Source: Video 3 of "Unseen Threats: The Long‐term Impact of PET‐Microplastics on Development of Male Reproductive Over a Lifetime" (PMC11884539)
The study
The authors fed male C57BL/6N mice ground water-bottle PET microplastics (5 mg per week in the feed) from 5 to 34 weeks of age, and compared their testes, epididymis, sperm, hormones and testis gene expression with untreated controls (CON).

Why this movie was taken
It is one of six videos (S1-S6) recorded to compare sperm motility in CON and PET mice. The label in the frame reads "PET (3)", so this is the PET-fed group; the number is probably the third representative sample, but the paper does not say. Sperm were taken from the cauda epididymis and filmed unstained in brightfield, so there is no fluorescent marker or colour code. Single panel. The objective was 10× or 40×; which one is not stated here. Scale bar 30 µm. No clock is printed and the frame interval is not given; many frames are repeats, and the last frame is black apart from the scale text.

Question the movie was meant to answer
How do sperm from a PET-fed mouse move, for comparison with sperm from control mice?

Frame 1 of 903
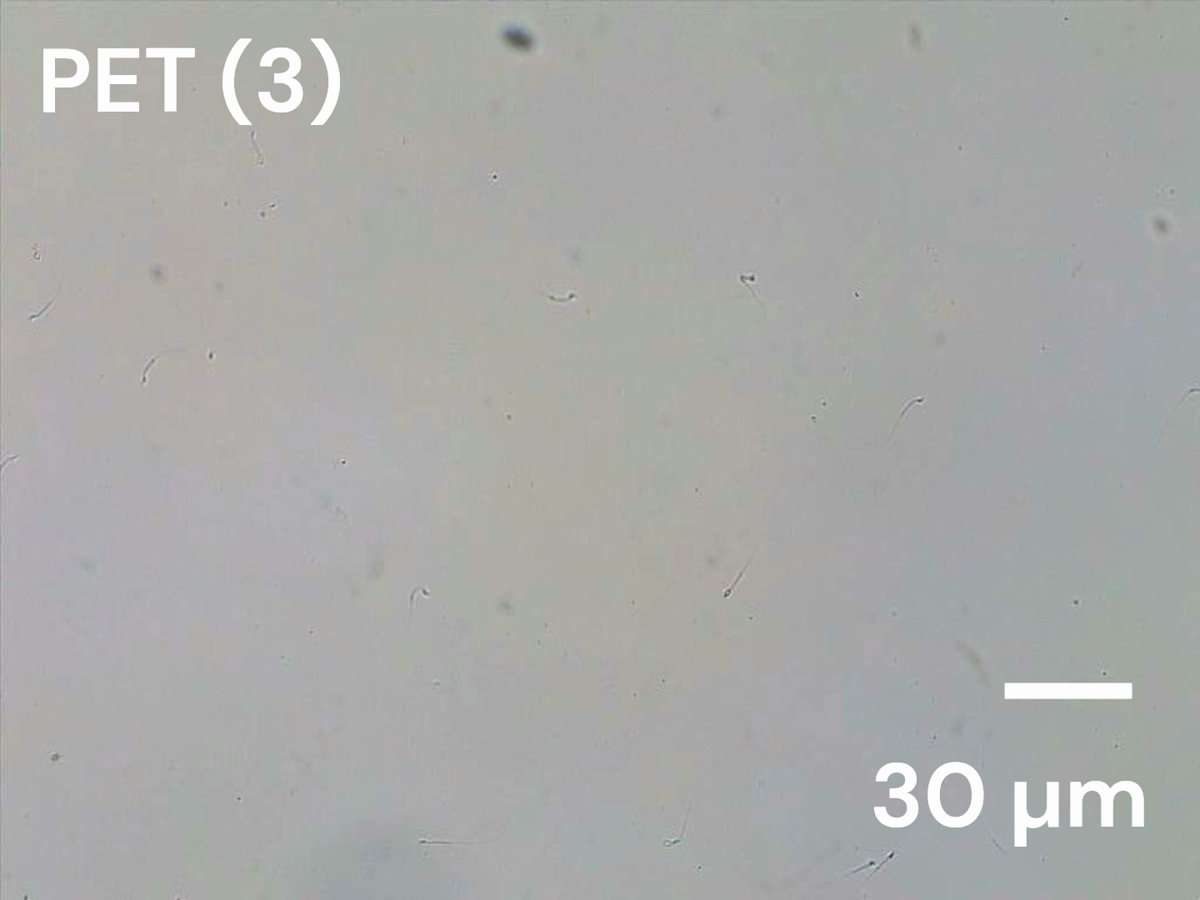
These are mature sperm from the cauda epididymis of a PET-fed mouse, unstained and released into fluid. Each cell has a hooked head carrying the nucleus and acrosome, a mitochondria-packed midpiece, and a long, thin principal piece. In normal mouse sperm, dynein motors use ATP to slide the axoneme's microtubule doublets, sending bends down the flagellum that push the cell forward. Sperm gain this capacity while passing through the epididymis, and bicarbonate, cAMP/PKA signalling and calcium tune the beat once they are released. Motility therefore tests energy supply, axoneme assembly and epididymal maturation together, any of which chronic PET exposure might impair.

At the start, the sperm are sparse and separate, with roughly a dozen in focus and pointing in different directions, so neighbours should hardly obstruct one another. Some flagella are nearly straight or gently arched, while a few cells are sharply curved or hooked near the head. Those bends could be phases of a beat, or fixed flexures from abnormal maturation or osmotic stress; one still cannot separate them, nor show which cells are alive. Visible cells measure far less than the roughly 120 µm of a mouse sperm against the scale bar, even allowing for faint tail tips, so I would judge travel in cell lengths.

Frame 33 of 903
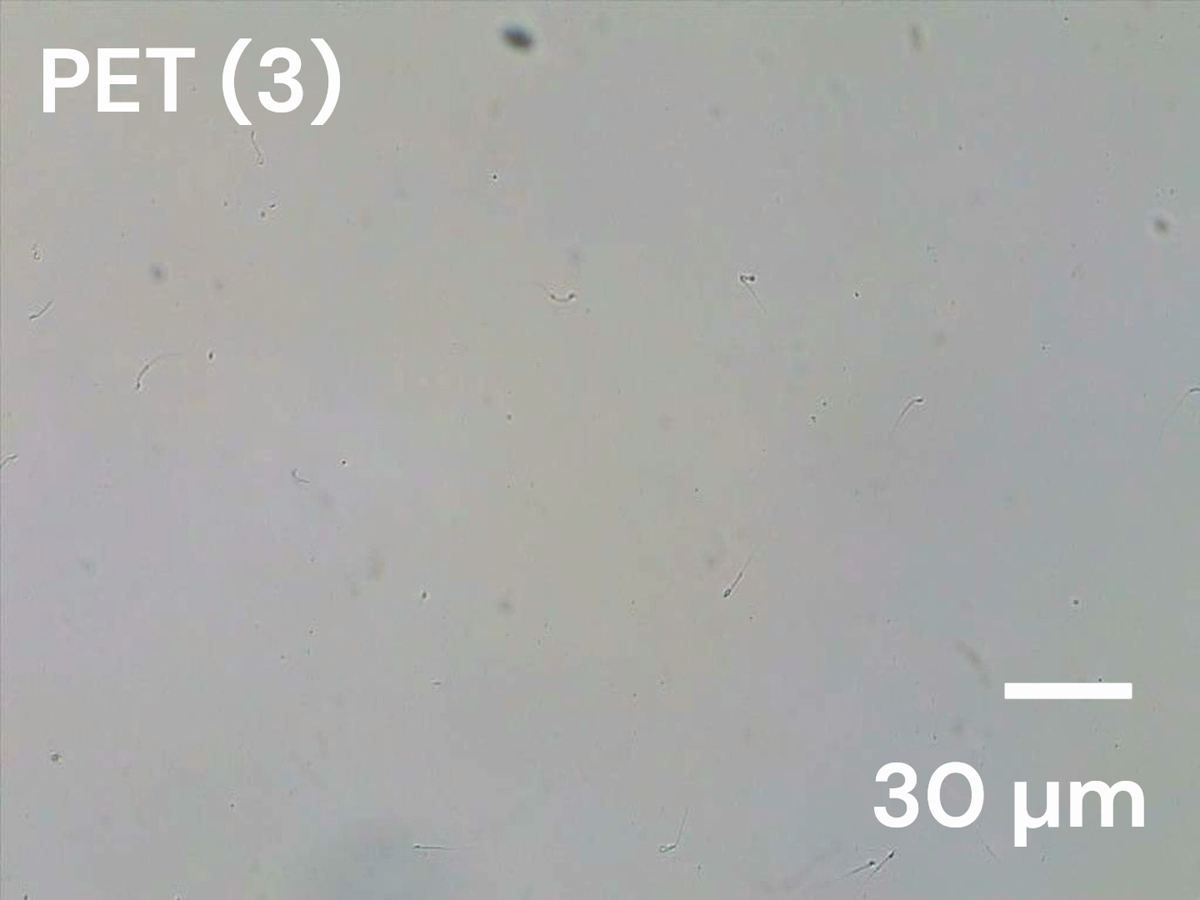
Motility in this sample is split: a few flagella are working while most cells lie still. The clearest swimmer, left of centre, travels a little over one visible cell length toward the upper left, its outline repeatedly changing angle and fading, as expected if it rolls or beats through the focal plane. Below it, the sperm I first saw with a hooked bend runs its flagellum from hook to sideways, out of focus, then straight down and back to the hook, about once every 14 frames, while its head barely moves. That bend was a beat phase: its dynein motors must still be hydrolysing ATP, but the head is probably stuck to the glass, so the beat yields no progress. A small cell just below also flicks a faint flagellum out to one side from a head that stays nearly in place.

Most other cells keep their position and shape, including the straight cell near the centre. They could be dead, quiescent or adhered. Three more creep slightly, but all in the same direction, at a pace like that of sperm-free particles, and without changing shape, so slow fluid drift carries them. This field alone has no control, so none of this can be attributed to PET.

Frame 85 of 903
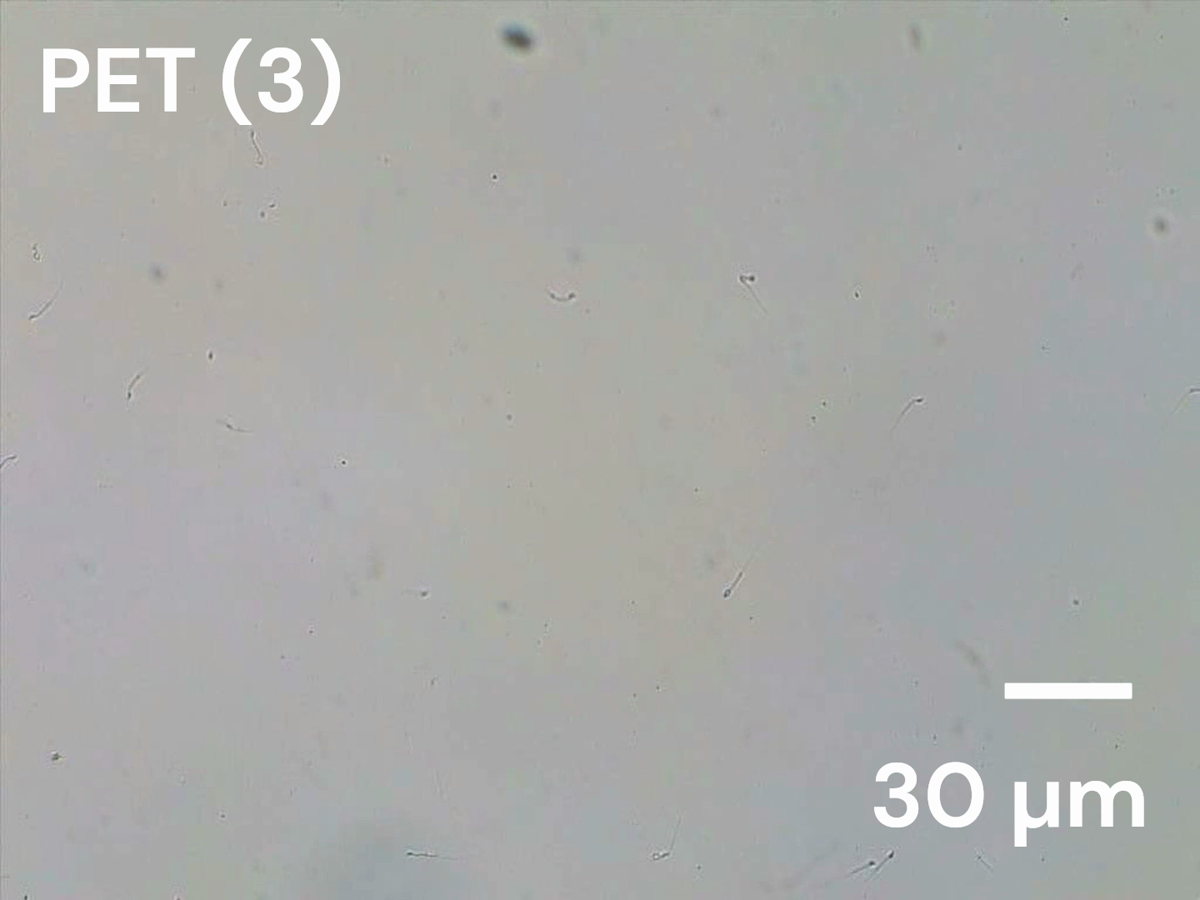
The lone swimmer keeps converting its flagellar beat into progress. It travels another two to three visible cell lengths toward the upper left, its outline alternating between a hook and a more extended shape and almost vanishing more than once. Repeated bending with net displacement implies sustained dynein-driven beating, probably with rolling or changes in depth. It moves upward while the creeping cells slip downward, so drift cannot explain its path.

The sperm below it still swings its flagellum through hooked and straightened positions around a nearly fixed head, strengthening the tethering explanation: its motor works, but its force goes into pivoting. The small cell beneath it is active too: its faint tail flicks while turning from one side of its head to above it, with the head staying almost in place.

The three creepers, including the arched cell at the left, shift again by similar small amounts toward the lower left. They hold their shapes and angles and share the heading of drifting particles that have no tail, so this is passive drift of loose cells. The straight cell near the centre and several others stay put, probably adhered; whether they are alive remains unknown.

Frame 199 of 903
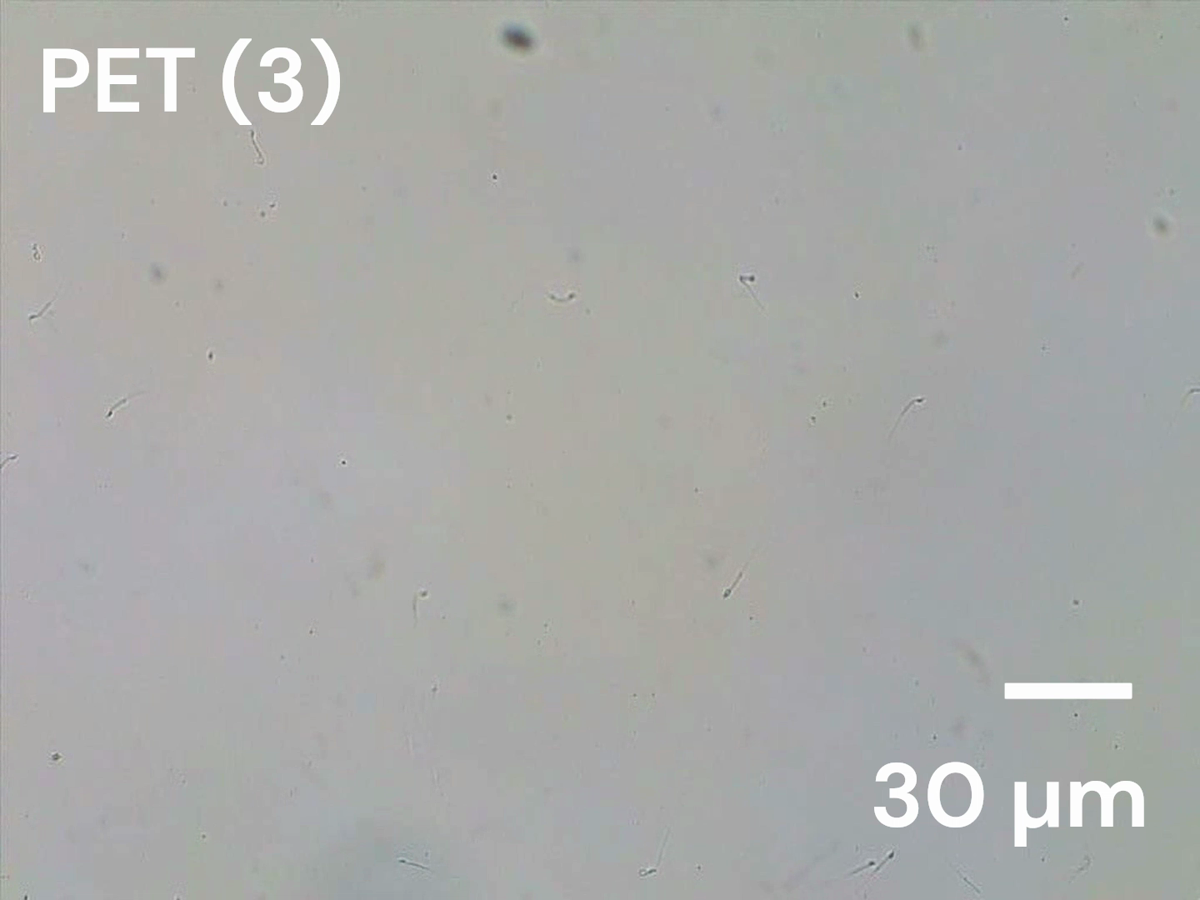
The swimmer keeps generating thrust, adding between five and six visible cell lengths toward the upper left at the same even pace as before. Its outline alternates between straight, hooked and nearly invisible without a sharp turn, so its axoneme is probably still beating regularly on a steady ATP supply. It crosses close to the arched creeper's tail and ends beside the straight resting sperm at the left, where the two overlap. Late in the interval a second sperm enters from the bottom edge near the lower right, its outline flipping between hook and rod as it advances against the drift, so it is swimming too.

The small cell below the tethered sperm turns its beating tail counterclockwise, as viewed, through more than half a circle about its head. Mouse sperm stuck at the head base are known to spin like this, in a direction set by which face of the head lies down (PMC4354980), so it is probably a second tethered, active cell. The first tethered sperm keeps beating without turning round.

The arched creeper drifts until about frame 160, when its head stops and only then does its tail begin to tilt. A bottom-edge sperm stops similarly, which suggests adhesion, while another, sharply bent, drifts on with its shape locked. The central straight cell remains still.

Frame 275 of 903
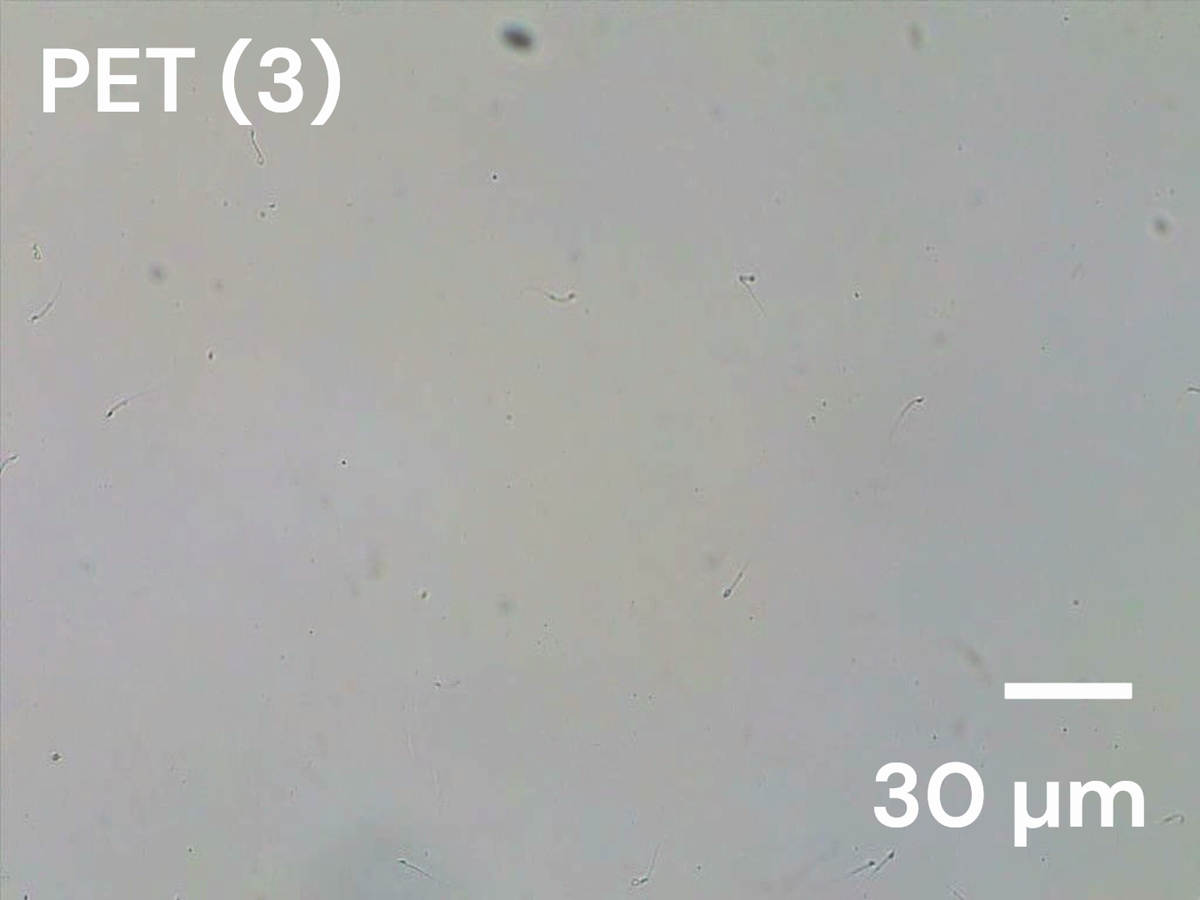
The swimmer's axoneme keeps driving it across the head end of the straight sperm at the left: a hooked cell emerges just beyond the resting head, reaches the field's left edge by about frame 240 and is gone. The contact neither traps it nor visibly slows it, so its absence means departure. As its tail passes, the resting sperm's head is pushed aside by about a head's width and eases back over the next twenty or so frames, so that cell seems held by a flexible attachment and its movement here is passive.

A second sperm is also swimming progressively. The hooked cell near the lower right advances from the bottom edge toward the right edge, flipping between hook, rod and near-invisibility, so at least two axonemes in this field produce travel.

The tethered sperm still beats around its fixed head, its flagellum hanging down, vanishing out of focus and reaching sideways in turn. The small cell just below goes on turning counterclockwise: its tail sweeps from lower left through straight down to the right, continuing the tethered spin.

The arched creeper's head stays where it stopped, while its tail slowly tilts in one direction; the sharply bent bottom-edge sperm still drifts lower left, so the flow continues.

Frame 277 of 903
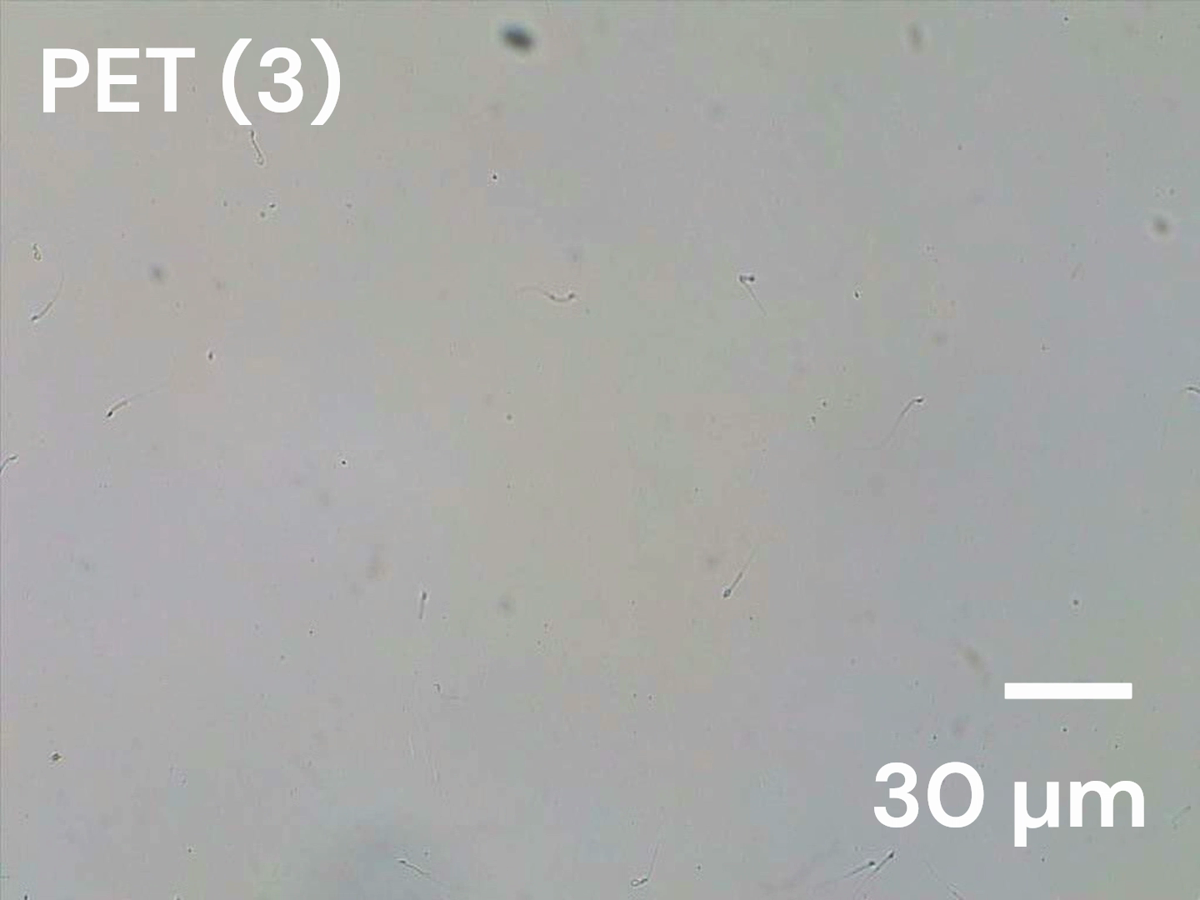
The tethered sperm is still converting ATP into bending rather than travel. Its flagellum was out of view at the previous frame and now hangs straight below a head that has not moved, so the tail has swung back into the focal plane. The small cell just below keeps its head in place with a faint tail still lying toward the right, consistent with the slow spin it has been making; one step is too short to add much.

The second swimmer is still in view at the right edge, straightening from a hook at almost the same place, which is another beat phase on its way out. Higher on that edge, the cell whose arched flagellum had held its pose since the start tips the visible part of its midpiece over. It may be starting to bend, though one step cannot separate a bend from a roll of the whole cell.

The arched creeper and the other resting sperm hold their heads in place. Several of their tails look longer, but they sharpen together across the field, so this probably reflects image quality. A single step is too coarse to give a beat frequency.

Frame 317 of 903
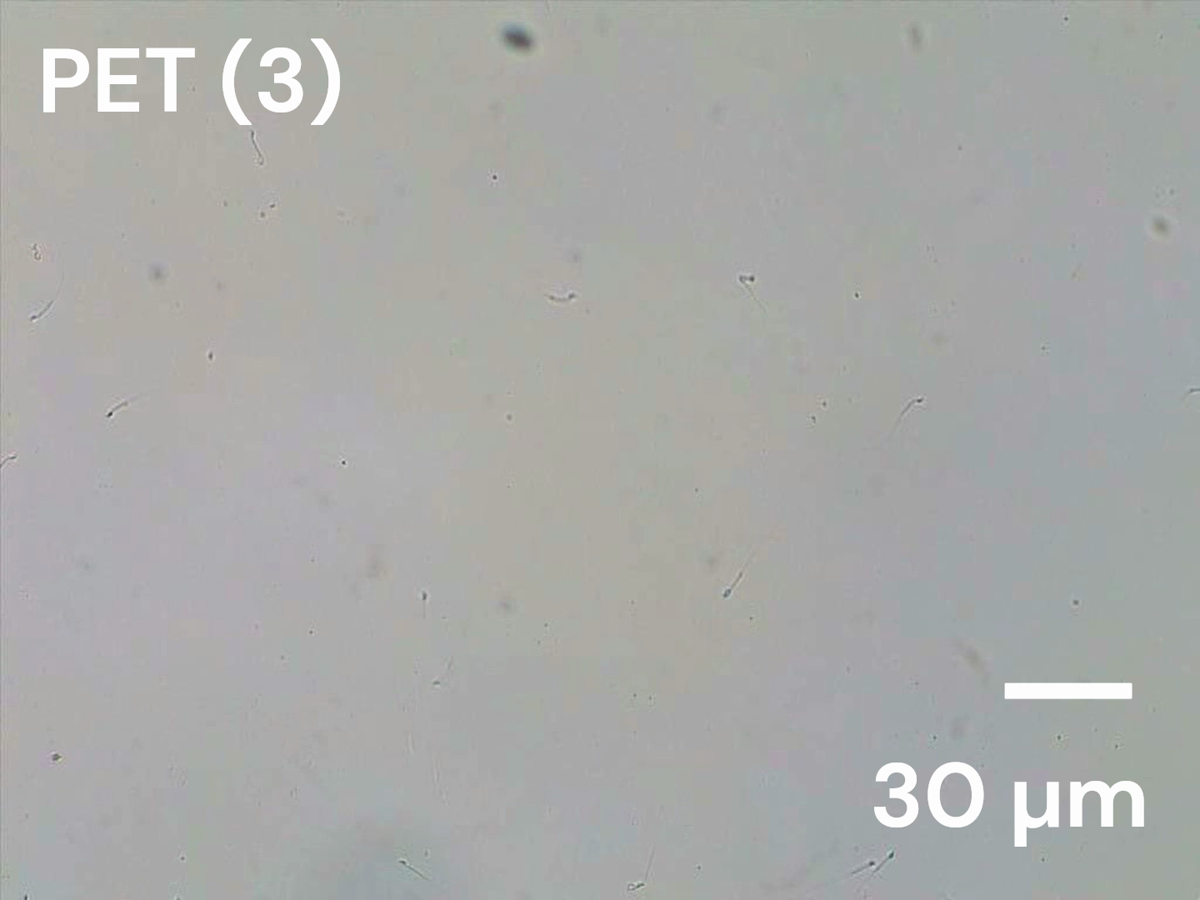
The tethered sperm keeps its axoneme cycling: its flagellum runs from hanging down to a hook, to lying sideways, tips out of focus and returns to hanging down, about three times over, or once every 13 or 14 frames. The head stays put throughout, so this is sustained, dynein-driven bending whose force is lost at the attachment point. The tail reaches only to one side of the head and below. This may be an asymmetric beat, which in mouse sperm is tuned by calcium (PMC4354980), but adhesion could also restrict the swing.

The small cell just below carries its tail on from the right to up and right about the same spot, which brings it round to where it began: it has now spun through one full turn. A steady turn in one direction, with neighbours not turning alongside it, needs its own motor.

The cell at the right edge, arched and motionless until now, throws its flagellum into a reversed, S-like bend and then returns to its arch, so it too has a working axoneme, used intermittently. The second swimmer passes out at the right edge early on.

The arched creeper's head still holds its place and most others stay put. Once the swimmer has left, the visible motor activity yields no travel.

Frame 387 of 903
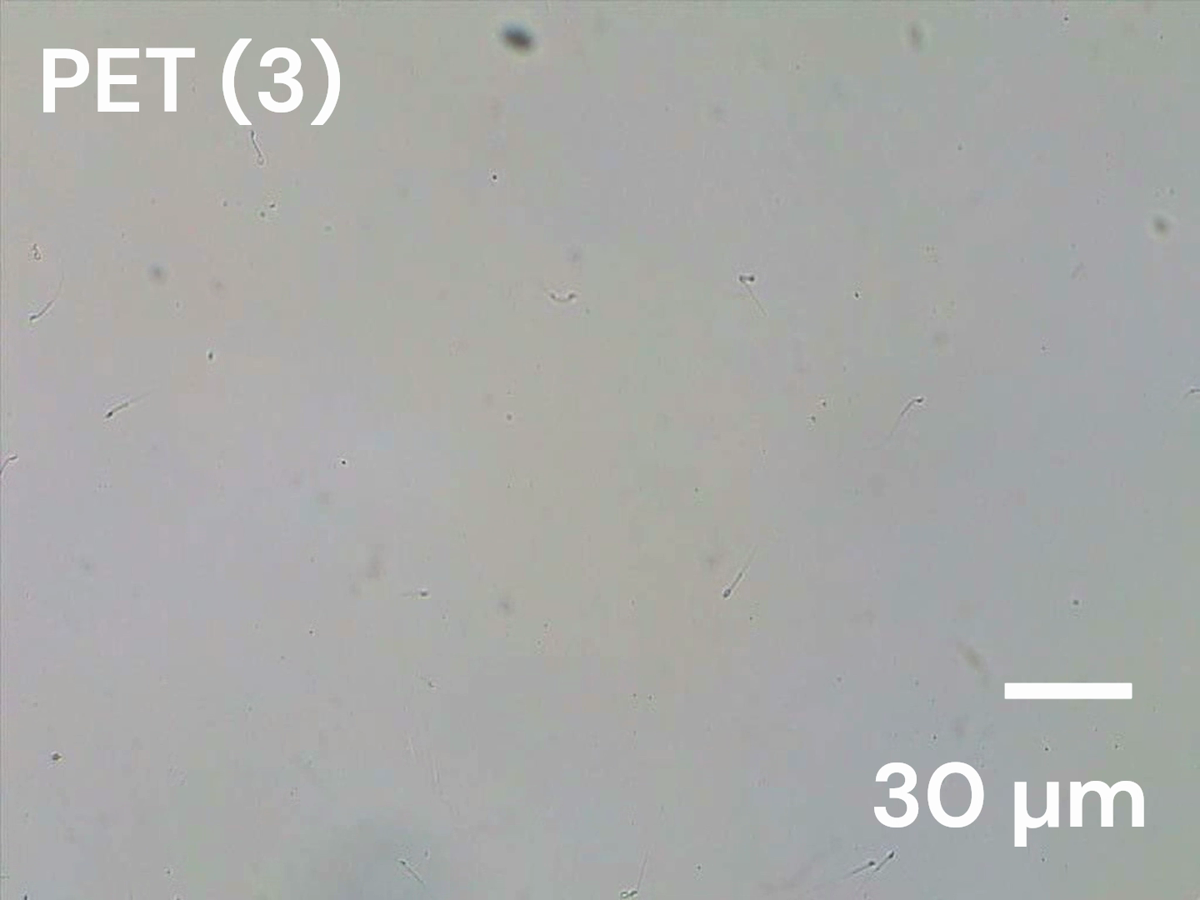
The tethered sperm keeps spending ATP on a beat that takes it nowhere. Its flagellum hangs down, curls into a hook, shortens as it probably tips out of focus, and ends lying sideways, while the head stays in place; several such cycles fit in this interval. The tail still appears mainly to the left and below, so the one-sided swing persists. That favours a real asymmetry or a restraint from adhesion over chance sampling, though the movie cannot separate those two.

The small cell just below keeps spinning counterclockwise: its tail moves from up and right, through upright, to the upper left of the same spot. The gradual passage shows that its changes of side come from rotation about the attachment, not from bending alternately to either side.

The right-edge cell reverses its bend once more, between about frames 343 and 367, then settles back into its arch. A repeated bend and recovery fits occasional active beating better than drift.

The sharply bent bottom-edge sperm slips farther lower left with its shape unchanged, carried by flow, while its neighbour pivots a little about a fixed head. The arched creeper's head and most others hold position, and no progressive swimmer enters. Stillness alone does not show that the others are dead.

